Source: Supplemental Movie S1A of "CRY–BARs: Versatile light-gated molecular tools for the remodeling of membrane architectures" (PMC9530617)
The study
The authors fuse the membrane-binding I-BAR domain of the protein MTSS1 to Cry2, a plant photoreceptor that self-associates in blue light, and to the red fluorescent protein mCherry. They express these fusions in cultured cells and neurons and test how they respond to light.

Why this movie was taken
It is part of the basic test of one fusion, Cry2-mCh-IBAR, in live HEK293T cells, with the whole cells illuminated. Single panel, widefield fluorescence, shown in grey: brightness is mCherry, so it reports where the fusion protein is. One image every 30 s (553 nm, 200 ms exposure). Blue light (470 nm, 50 ms pulse every 30 s) is given only from 6:00 to 16:30 min:s; before (0:00 to 5:30) and after (17:00 to the end) there is none. The printed clock runs from 00:00 to 27:30 min:s. Scale bar 10 µm.

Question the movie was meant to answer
Do the distribution of the fusion protein and the shape or movement of the cell edge differ before, during and after blue light, and if so, where and when?

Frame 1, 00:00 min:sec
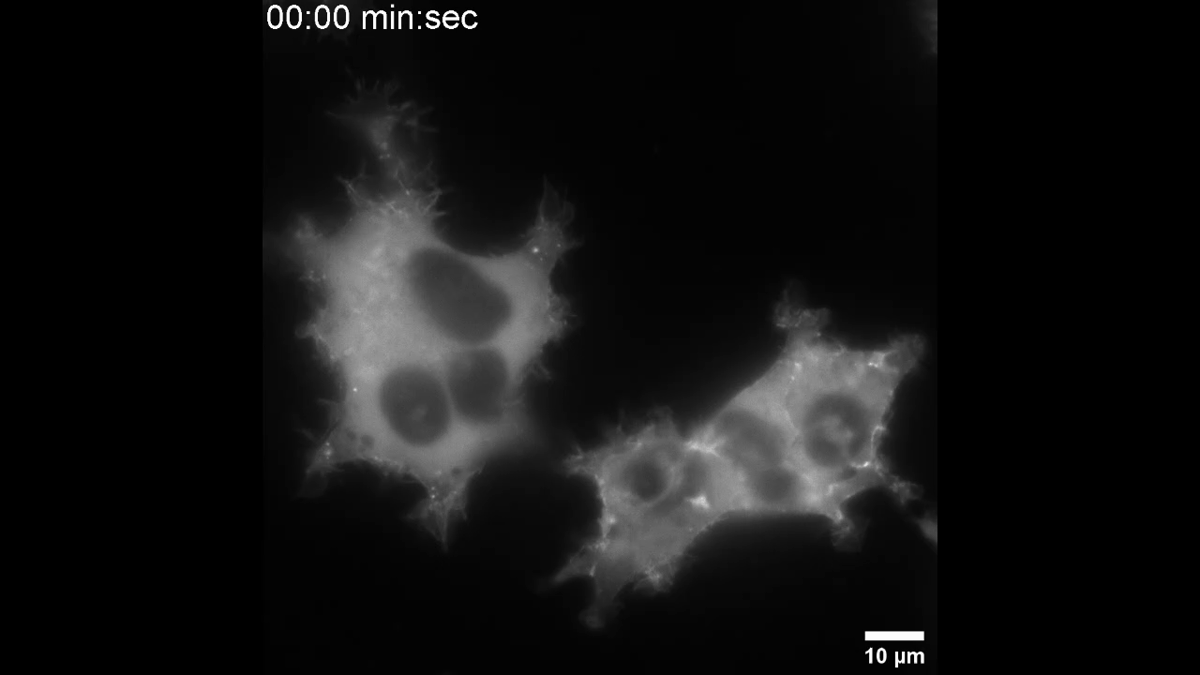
These HEK293T cells carry a light-gated version of an I-BAR protein. The MTSS1 I-BAR domain is a curved, positively charged dimer that, from other work, binds PI(4,5)P2-rich inner plasma membrane and favours outward bending, as in filopodia and ruffles, where actin pushes from inside. Fused Cry2 self-associates in blue light. Clustering should therefore give many weak membrane contacts at once, raising avidity and drawing the fusion from cytosol to membrane; in darkness Cry2 relaxes over minutes. The 553 nm imaging light lies outside Cry2's activating range, so this is the dark baseline.

In this state most of the fusion appears to be a soluble cytosolic pool: mCherry fills the cell bodies evenly and is largely kept out of the nuclei. A smaller share already sits at membrane, marking thin filopodia-like spikes and ruffled corners, plus bright seams and patches in the right-hand group, some probably cell–cell contacts or folded membrane. So I-BAR binding is not strictly off in the dark, though thicker or folded membrane also looks brighter in widefield. Between the spiky corners several edges are smooth and concave, probably held taut by actomyosin between adhesions. The left-hand mass holds three nuclei without clear borders between them, so it may be several cells or one multinucleate cell.

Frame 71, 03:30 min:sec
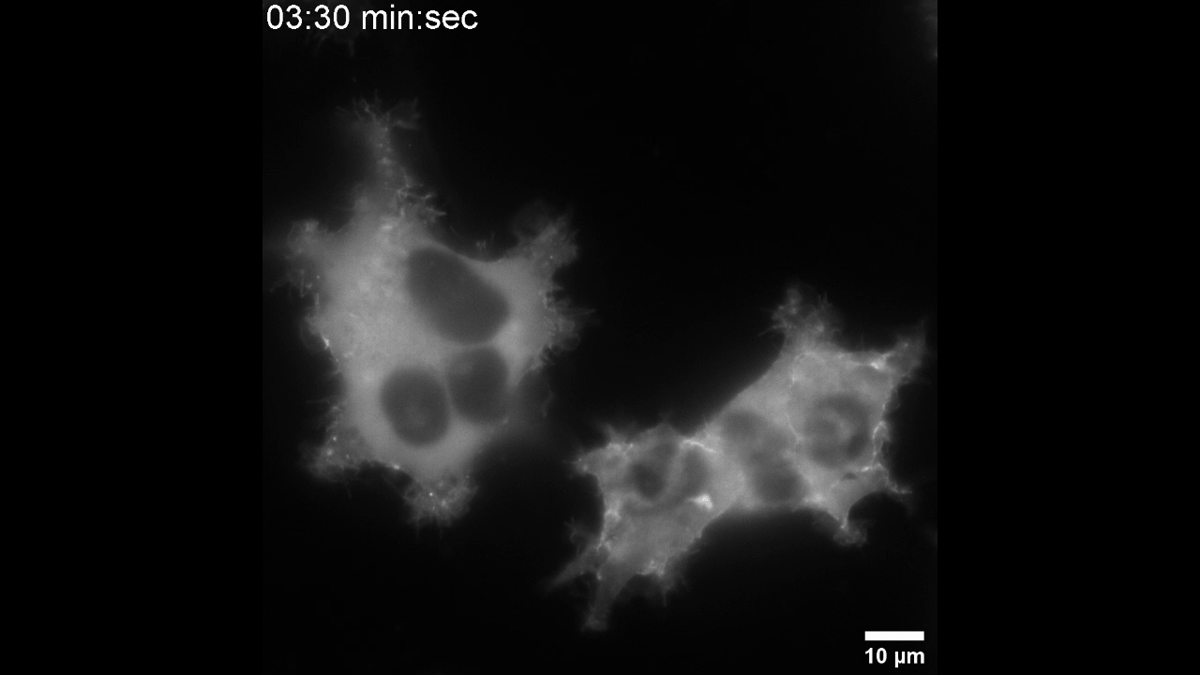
Without blue light, the cells keep remodelling their edges, so protrusion is already active before Cry2 is triggered, and it takes both spiky and sheet-like forms. Membrane turns over at the corners within about a minute. The left-hand mass draws in the long spike at its lower tip and has a rounded, bristly tuft there by 2:00–3:00, while its upper right corner swaps a tapered spike for a thin, fan-like veil by 3:30. The upper corner of the right-hand group goes from a ruffle, through a thin tall extension, to a brush of fine spikes. Actin assembly and retraction probably drive this, and the overexpressed I-BAR may add to it through its dark binding; without a control cell the two can't be separated.

Gains and losses of edge nearly balance, so the cells neither spread nor shrink, and the smooth concave edges between corners barely move, as expected if they are under tension. The fusion stays mostly cytosolic, with no new clusters or general shift to membrane. Seams in the right-hand group gain no lasting contrast against the cytosol; the small changes in their sharpness come with a slight blurring of the right nucleus, so focus explains them without any recruitment.

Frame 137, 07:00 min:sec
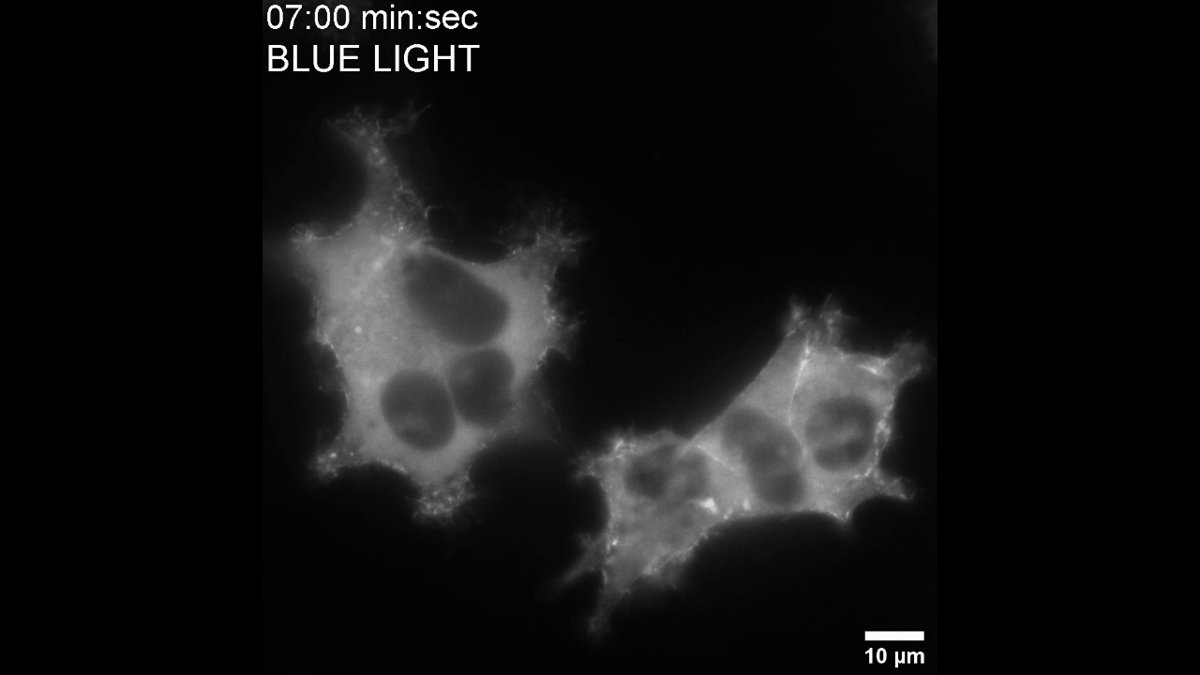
As blue light begins, the fusion starts to look more membrane-bound, as expected if Cry2 clustering raises I-BAR avidity. Until 05:30 the cells only kept remodelling: the left-hand mass spread a fan-like veil at its upper right corner, and the left cell of the group grew a comb of fine spikes along its lower edge. The upper border between the two right-hand cells of the group shows as a thin line at 06:00, is continuous and brighter by 06:30, and by 07:00 fine bright points dot several free edges. The border now reads more firmly as a cell–cell contact, where two apposed membranes would double the signal. The nuclei sharpen between 06:00 and 06:30, so refocusing may contribute; a small dip in cytosolic signal is matched over the nuclei, so it isn't clear depletion.

Protrusions start to shrink. The comb of spikes has nearly gone by 07:00, and the left-hand mass has fewer spikes along its flank and a smoother neck. The knob at the group's lower right corner is already gone at 06:00, too early to credit to light, whereas the corner beside it throws out a rounded ruffle at 06:00–06:30 that is folding back by 07:00. Clustered I-BAR may be disturbing the membrane–actin link that supports protrusions, but corners also retracted in the dark, so the link to light is still provisional.

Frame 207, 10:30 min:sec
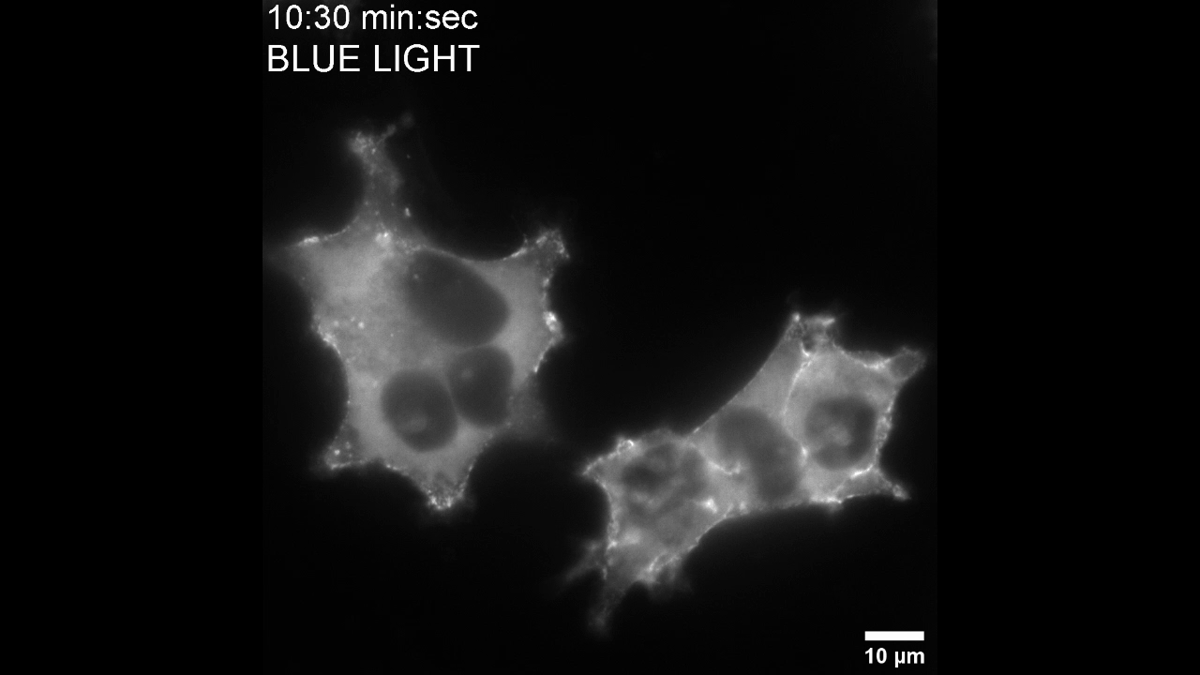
With blue light continuing, the fusion gathers into patches at the cell edge while protrusions shrink in both groups, which strengthens the case for a light response. In the dark, corners both grew and retracted. Now the left-hand mass gradually loses its bristles at the upper right, side and lower corners, leaving short, blunt tips edged with bright puncta by 10:30, and its upper arm narrows. The top brush of the right-hand group similarly collapses to a beaded rim. Nuclear outlines stay clear, so defocus alone is unlikely.

Cry2 clustering is probably holding I-BAR domains at the membrane. Rather than driving new filopodia, these clusters may disturb the membrane–actin coupling that sustains them, although folded membrane left by retraction would also look bright. The effect is local: cell bodies stay spread, taut edges hold, and the lower left spikes of the right-hand group largely persist. Much of the fusion remains cytosolic, so recruitment is partial.

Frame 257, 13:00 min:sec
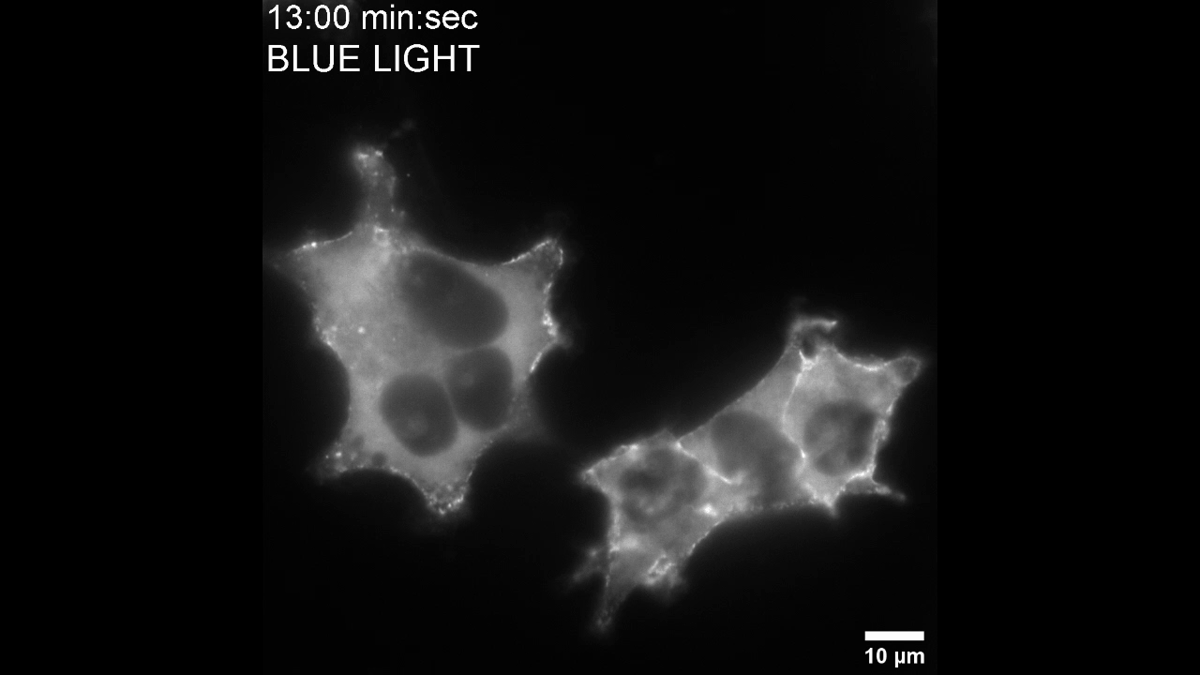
The cells hold their light-induced state at the free edges, but the fusion is still building up at contacts. Retraction slows, and the beads on the left-hand mass stay about as bright as at 10:30, suggesting free-edge recruitment is near a plateau. The clearest loss is at the lower right of the right-hand group, where the thin sheet between two corners withdraws from about 12:00, leaving by 13:00 a notch between a blunt point and a narrow spike. Membrane probably pulls back between adhesions that hold. At the group's top, the gap beneath the hooked remnant widens.

The lower part of the contact between the middle and right cells brightens, and the contact between the left and middle cells becomes a continuous line. Both fit I-BAR accumulating on paired membranes, though cells that contract and thicken would also turn their contacts more edge-on. On the left-hand mass the large patch on the right flank starts to divide into smaller ones rather than fading. Next to it, from about 11:00 to 12:00, the cell pushes out a faint, thin veil nearly free of bright fusion, so ruffling is damped in light but not stopped. The small round areas that exclude the fusion near the lower left corner, few at the start of the movie, are now easier to see; they may be vacuoles or macropinosomes. The cytosolic pool remains large.

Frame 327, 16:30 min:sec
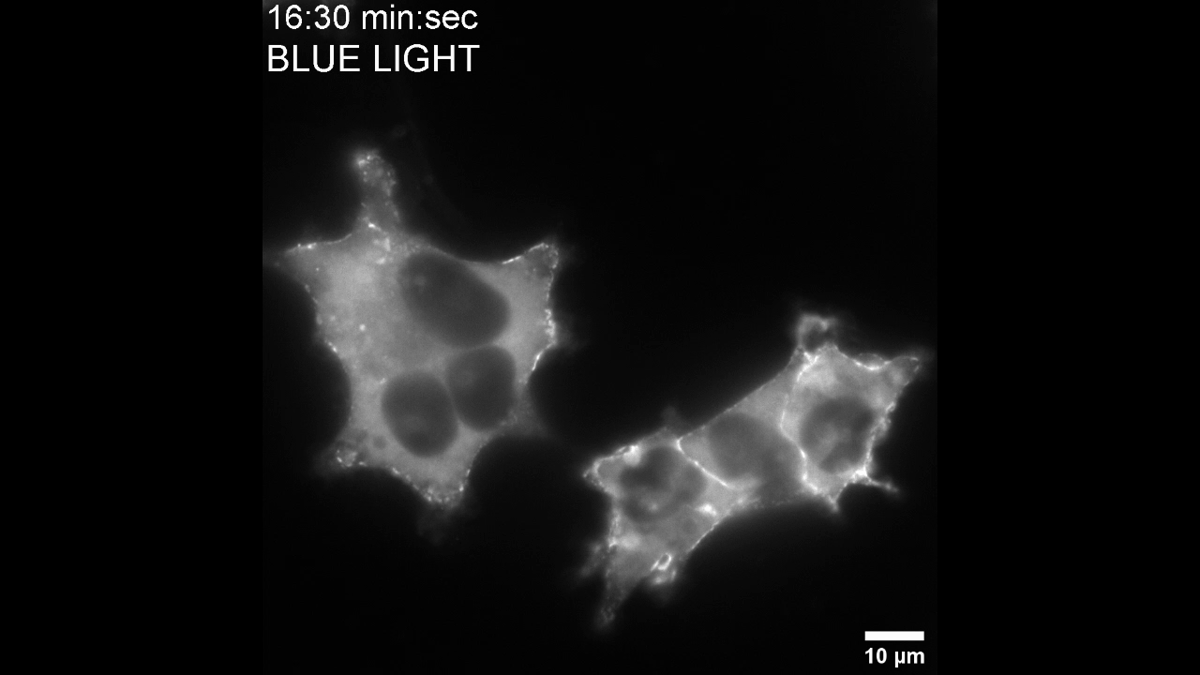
By the last blue pulse, the cells are close to a steady light-adapted state at their free edges: the outlines lose only about 1% more area, and the left-hand mass keeps its spaced beads at constant strength. The contacts still change. The one between the left and middle cells of the right-hand group becomes longer and brighter, and so does the lower part of the other, while that one's upper part grows fainter. Gains fit clustered I-BAR being retained on paired membranes, but the nuclei of this group sharpen too, so focus or a more upright contact may add to them. The cytosolic pool is still large, supporting partial recruitment.

Much of what moves is leftover protrusion. The hooked remnant at the group's top curls into a nearly closed loop, the blunt right-hand corner narrows to a point, and the folded loops near the lower edge tighten into an oval ring. Collapsing ruffles could produce these shapes; nothing shows that the ring has pinched off as a vesicle. A diffuse bright patch gathers inside the top of the right cell from about 15:00. The left-hand mass also keeps the faint veil at its right flank and adds another beyond its lower tip from about 14:00. These sheets carry little fusion, so some ruffling can go on at an edge lined with clusters, although it does not re-extend the cell.

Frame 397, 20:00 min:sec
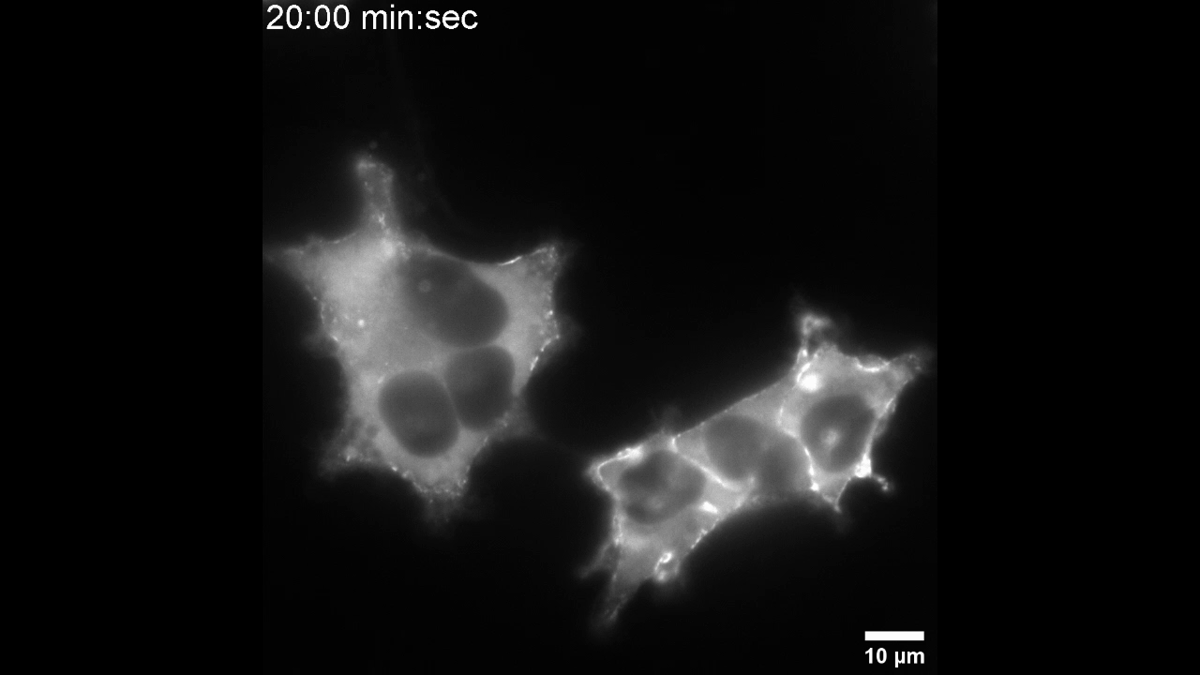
With blue light off, the fusion is starting to let go of the membrane, slowly and unevenly. On the left-hand mass the edge beads lose half of their light-induced contrast by about 19:30, 3 minutes after the last pulse. The upper left corner goes first, having lost most of its bead line by 20:00, and the lower tip also dims, while puncta at the upper right corner and right flank persist more. In the right-hand group, the contact between the left and middle cells loses roughly a third of its contrast; the upper part of the other contact, already faint at 16:30, is broken into dots, but its lower part stays fully bright. In other work small Cry2 aggregates dissociated within 10 minutes while large clusters of strongly clustering variants lasted an hour in the dark (PMC5601944), so cluster size could explain some of the unevenness. Focus also shifts slightly, which could dim some edges.

Protrusion picks up a little: besides the veils already present, faint fringes appear along the left-hand mass's left flank and lower left corner, and from about 18:00–19:00 at the lower right corner of the right-hand group. The folded loops persist, and the diffuse patch near the top of the right-hand cell condenses into a compact bright spot, as does the base of its shrinking lower right spike. These are probably compacted or internalised membrane that keeps its I-BAR, and they show that release isn't uniform.

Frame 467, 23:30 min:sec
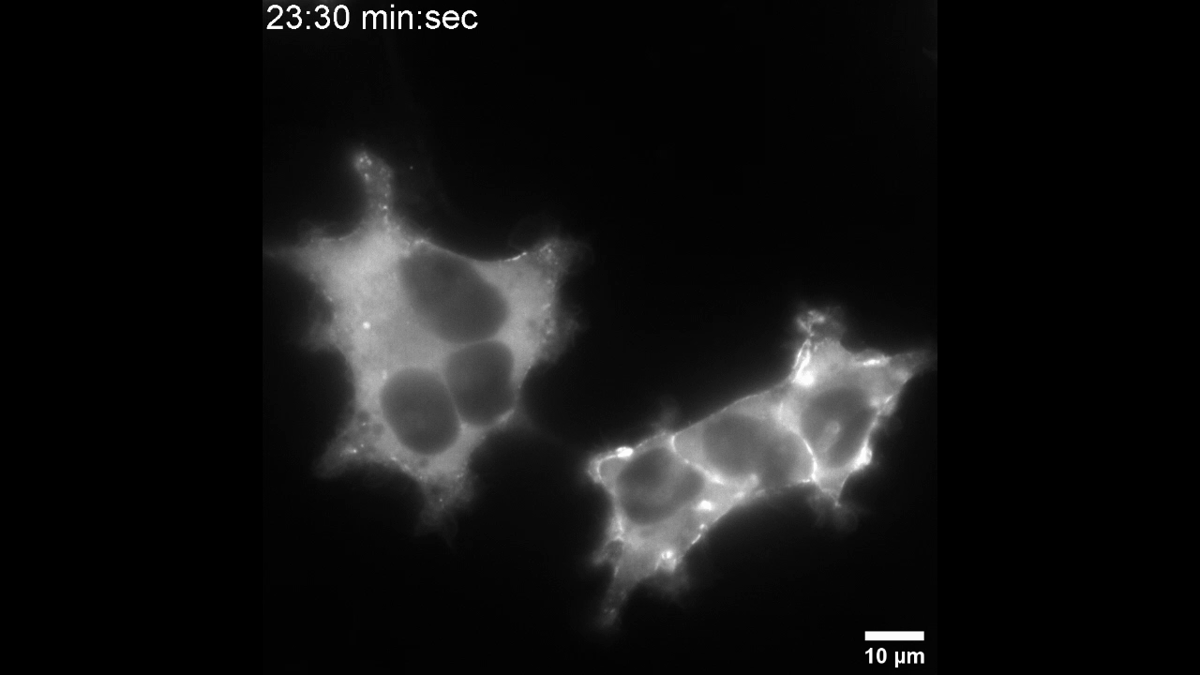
About seven minutes after the last blue pulse, the fusion has left many of the left-hand mass's free edges, where roughly three-quarters of the light-induced bead contrast is gone, and the cells ruffle more. This strengthens the case that membrane recruitment is reversible. The beaded line along the mass's right side largely goes by about 21:30 to 22:00. Over the same minutes, faint, fan-like veils widen at its right flank and at its upper right and lower corners, then at the top and lower right corner of the right-hand group. They resemble the fans seen at some corners in the dark and are probably thin actin-driven sheets. Loosening of Cry2 clusters may free them, but the flank veil began while light was still on, so cluster loss is not strictly required. The sheets turn over without re-spreading the cells, whose footprint stays near its light-reduced size.

Release remains incomplete. The lower part of the contact between the middle and right cells stays as bright as in light, while the contact between the left and middle cells dims. The folded loops collapse into a compact spot, another spot condenses at the left cell's upper edge, and the hooked lower right spike is drawn in by about 22:00, so some I-BAR-rich membrane is still compacting while new edge forms elsewhere.

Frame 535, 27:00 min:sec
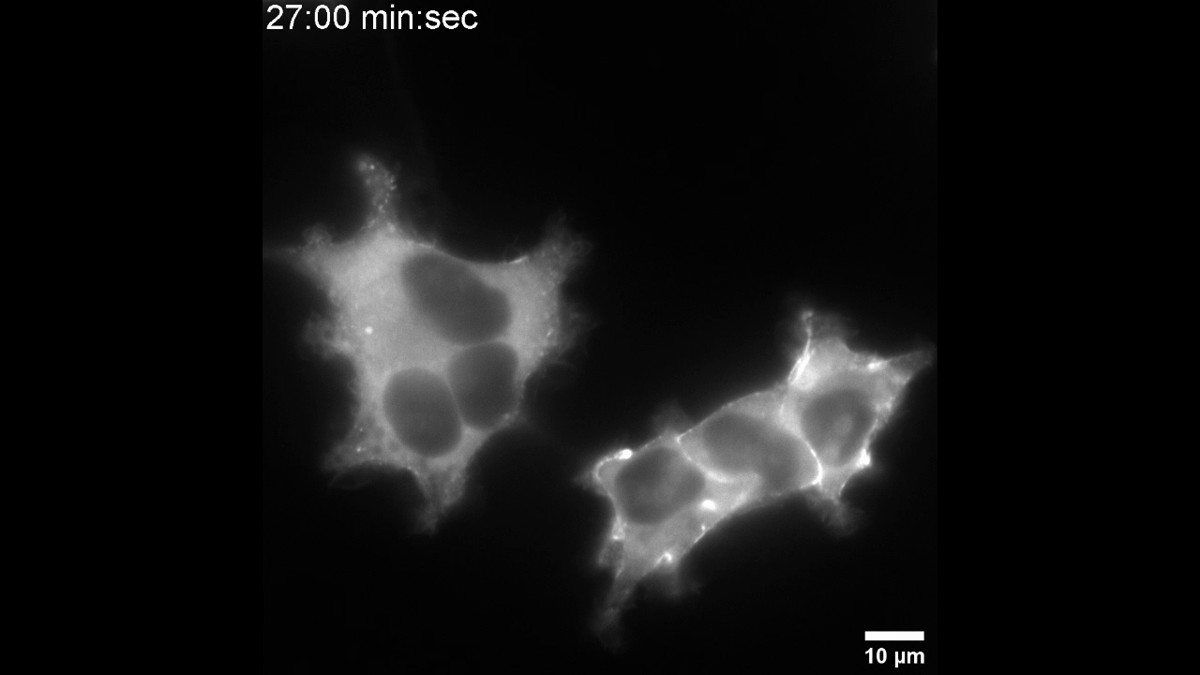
About ten minutes after the last blue pulse, the fusion has left most free edges of the left-hand mass, and its cells keep ruffling. Release is now slow: the flank beads are almost steady at their low level, those at the upper right corner fade further apart from a short line along its top edge, and over four-fifths of the light-induced contrast has gone. The cytosol stays bright, which argues against bleaching alone. Fine, hair-like fringes lengthen at the flank and corners, and the lower tip draws out to a point. Probably Cry2 clusters are dissolving and actin is again pushing the membrane out, though gains and losses of edge balance, so the mass does not regain the area it lost in light. A slight focus change may soften some puncta.

The right-hand group recovers less completely. The compact spot near the top of the right cell gradually dims and spreads, and the one near the left cell's lower edge shrinks to a small fold. These now look more like reversible membrane folds than stably internalised material. Other bright patches persist. The lower part of the contact between the middle and right cells is undiminished, whereas the contact between the left and middle cells is down to about half its peak contrast. The top tuft narrows to a thin spike amid a faint veil, showing that protrusions are turning over, not simply expanding.

